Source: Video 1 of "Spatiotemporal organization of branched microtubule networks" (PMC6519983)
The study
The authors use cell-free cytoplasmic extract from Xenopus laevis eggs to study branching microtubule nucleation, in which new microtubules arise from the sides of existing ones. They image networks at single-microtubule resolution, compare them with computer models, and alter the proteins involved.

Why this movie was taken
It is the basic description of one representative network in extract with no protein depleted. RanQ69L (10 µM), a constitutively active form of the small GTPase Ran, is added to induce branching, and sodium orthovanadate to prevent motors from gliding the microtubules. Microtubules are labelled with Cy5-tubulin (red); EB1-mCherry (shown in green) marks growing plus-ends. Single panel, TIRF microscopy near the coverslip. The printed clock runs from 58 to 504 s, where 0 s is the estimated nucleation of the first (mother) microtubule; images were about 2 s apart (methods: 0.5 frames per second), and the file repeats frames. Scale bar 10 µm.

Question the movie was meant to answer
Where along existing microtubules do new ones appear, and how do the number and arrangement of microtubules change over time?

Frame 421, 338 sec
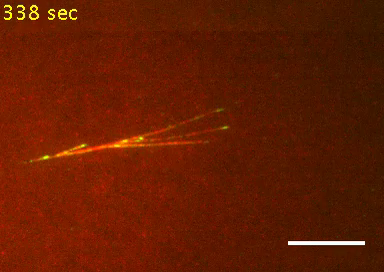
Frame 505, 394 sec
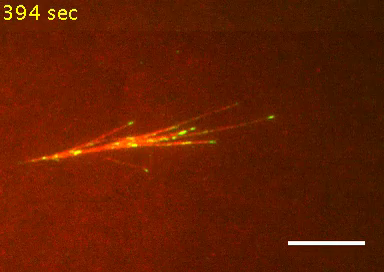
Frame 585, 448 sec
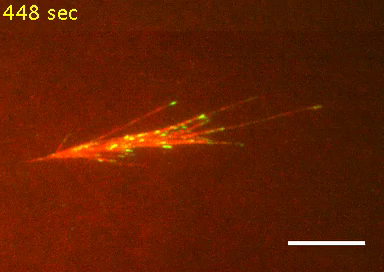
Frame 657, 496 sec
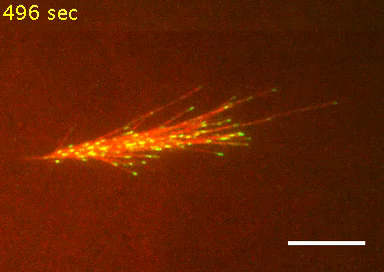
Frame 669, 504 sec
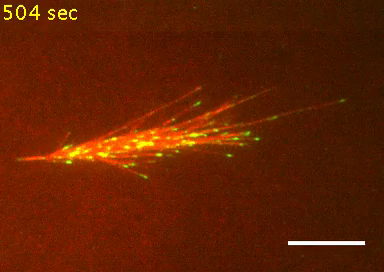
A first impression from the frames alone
A possible backward-growing microtubule breaks the fan's polarity. Seen: an EB1-marked microtubule rises steeply at 454-460 s, one leans back toward the minus-end at 466-470 s, and an EB1 spot continues that way until 480 s. At 502-504 s EB1 sits at the far minus-end while the segment brightens. Known: branching largely preserves polarity. Inference: this could be a rare reversed daughter or a flexible branch that swung over. If real, a single reversed event could seed an oppositely directed fan.

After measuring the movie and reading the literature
One new microtubule branch probably swung backward
One short new microtubule near the rear end of the network starts at a steep forward angle and about 20 seconds later points backward, most simply because it swung about its attachment point, whereas three other steep branches kept their angle and no oppositely directed network was seen.

The decisive test, following this microtubule without a gap, cannot be run: it is invisible for two images (462-464 s). The count also argues against a general rule: 1 of 4 isolated steep branches measured in three movies changed direction.

Branching networks in egg extract are polar because daughters grow nearly in the mother's direction. The first reader saw, near the mother's minus-end, a microtubule rise steeply, one lean backward, and a late EB1 end spot, and asked whether a reversed daughter had formed.

The first part is seen. A tip leaves the tail at 456-460 s, disappears, and at 466 s lies on the other side with a lattice leading back to the tail; it is followed to 478 s, doubtfully 480 s. On one fixed foot, it lengthens from 1.07 to 2.68 µm in 14 s, about 6.5 µm/min, while its angle to the mother goes from 57-70 to about 140, then 160 degrees. That speed is ordinary, and growth alone cannot carry the tip 2.4 µm in 6 s. The reader's own refuting test, rotation about a fixed foot, is therefore largely met. Against this, length stops increasing after 470 s, and other steep branches in Videos 1, 2 and 8 held their angle within a few degrees. Those were mostly longer, so a short newborn may differ, but detachment or a second microtubule remains possible. What turned it is untested.

The late event is separate. At 500-504 s the whole tail brightens in tubulin and EB1 while background and an isolated branch stay steady. The end lies near the mother's earlier minus-end and is seen in two images only, too few to judge growth. The tail most likely settled into the TIRF layer; its signal, 1.7 times any since 330 s, suggests overlapping microtubules too.

No backward fan is seen. A second EB1 spot on the tail travels forward, as do the minus-end spots followed in Video 2. Video 5's opposed microtubule cannot be assigned.

The source passages and figures I opened do not report the event. The nearest paper opened says that most branches, not all, keep polarity; augmin's hinge is known to flex, with a proposed spread of 20-30 degrees. What is left is one probable swing of roughly 90 degrees, worth counting in newborn branches of many control networks.

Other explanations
1. Separate daughter born reversed (about 15%): appears at 466 s already 2.3 µm long, grown unseen outside the TIRF layer. For: two blank images; other joints look stiff. Against: foot and length coincide with the earlier daughter.
2. Daughter detached from its foot, or an unattached microtubule drifting past (about 17%). For: goes in and out of view, foot unresolved at 468-478 s, attached branches elsewhere did not swing. Against: lattice traced to the tail at 466 s.
3. The tail itself bending (about 6%). Against: on-axis tail EB1 is separate, (33,159) at 466 s and (34,159) at 468 s.
4. Noise or compression (about 2%). Against: 18-47 x noise in most images.
End spot at 502-504 s, rivals: (a) plus-end of the reversed daughter (about 10%): at 0.9 px/s from 456 s it should have left the frame unless it paused or shrank; (b) a comet just nucleated at the mother's minus-end, as in Video 2 (about 15%): two images cannot decide.

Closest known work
Nearest: PMC6959992 (opened, passages): Xenopus reconstitution; branches preferentially under 90 degrees and 'most' keep mother polarity, implying a minority that do not. What is left as new: one apparent change of angle after birth, in time-lapse, in extract; one event.
PMC6959987 (opened, passages): Drosophila augmin and gamma-TuRC junctions whose polarity and angles varied 'far more widely' than in vivo, attributed to settling on the coverslip. Same: other orientations are possible. Differs: pre-formed, taxol-stabilised microtubules.
PMC9512787 (opened, passages): augmin hinge opening of 23 degrees proposed to set the 20-30 degree spread. Same: flexible joint. Differs: far smaller than this apparent swing.
PMC9481612 (opened, passages): augmin highly flexible; structure only.
PMC10284841 (opened, passages): uniform-polarity networks with vanadate; no reversed branch in the passages read.
PMC10881172, PMC10102177: search results only. Verma and Maresca 2019: known only by citation in PMC6959987, not found or read.

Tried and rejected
One comet growing backward along the tail: rejected, the 460-466 s jump is 24 µm/min and positions turn around a foot. Spot at 474-492 s as part of it: rejected, moves forward. A general loose-hinge claim: rejected, 3 of 4 steep branches held angle (a first attempt at this measurement, a check, crashed and gave nothing). 502-504 s as a global focus or gain change: rejected. Video 5's upward microtubule as a repeat: rejected, base hidden beside an opposed fan. Max-in-band red signal as microtubule number: replaced by background-subtracted integrated signal.

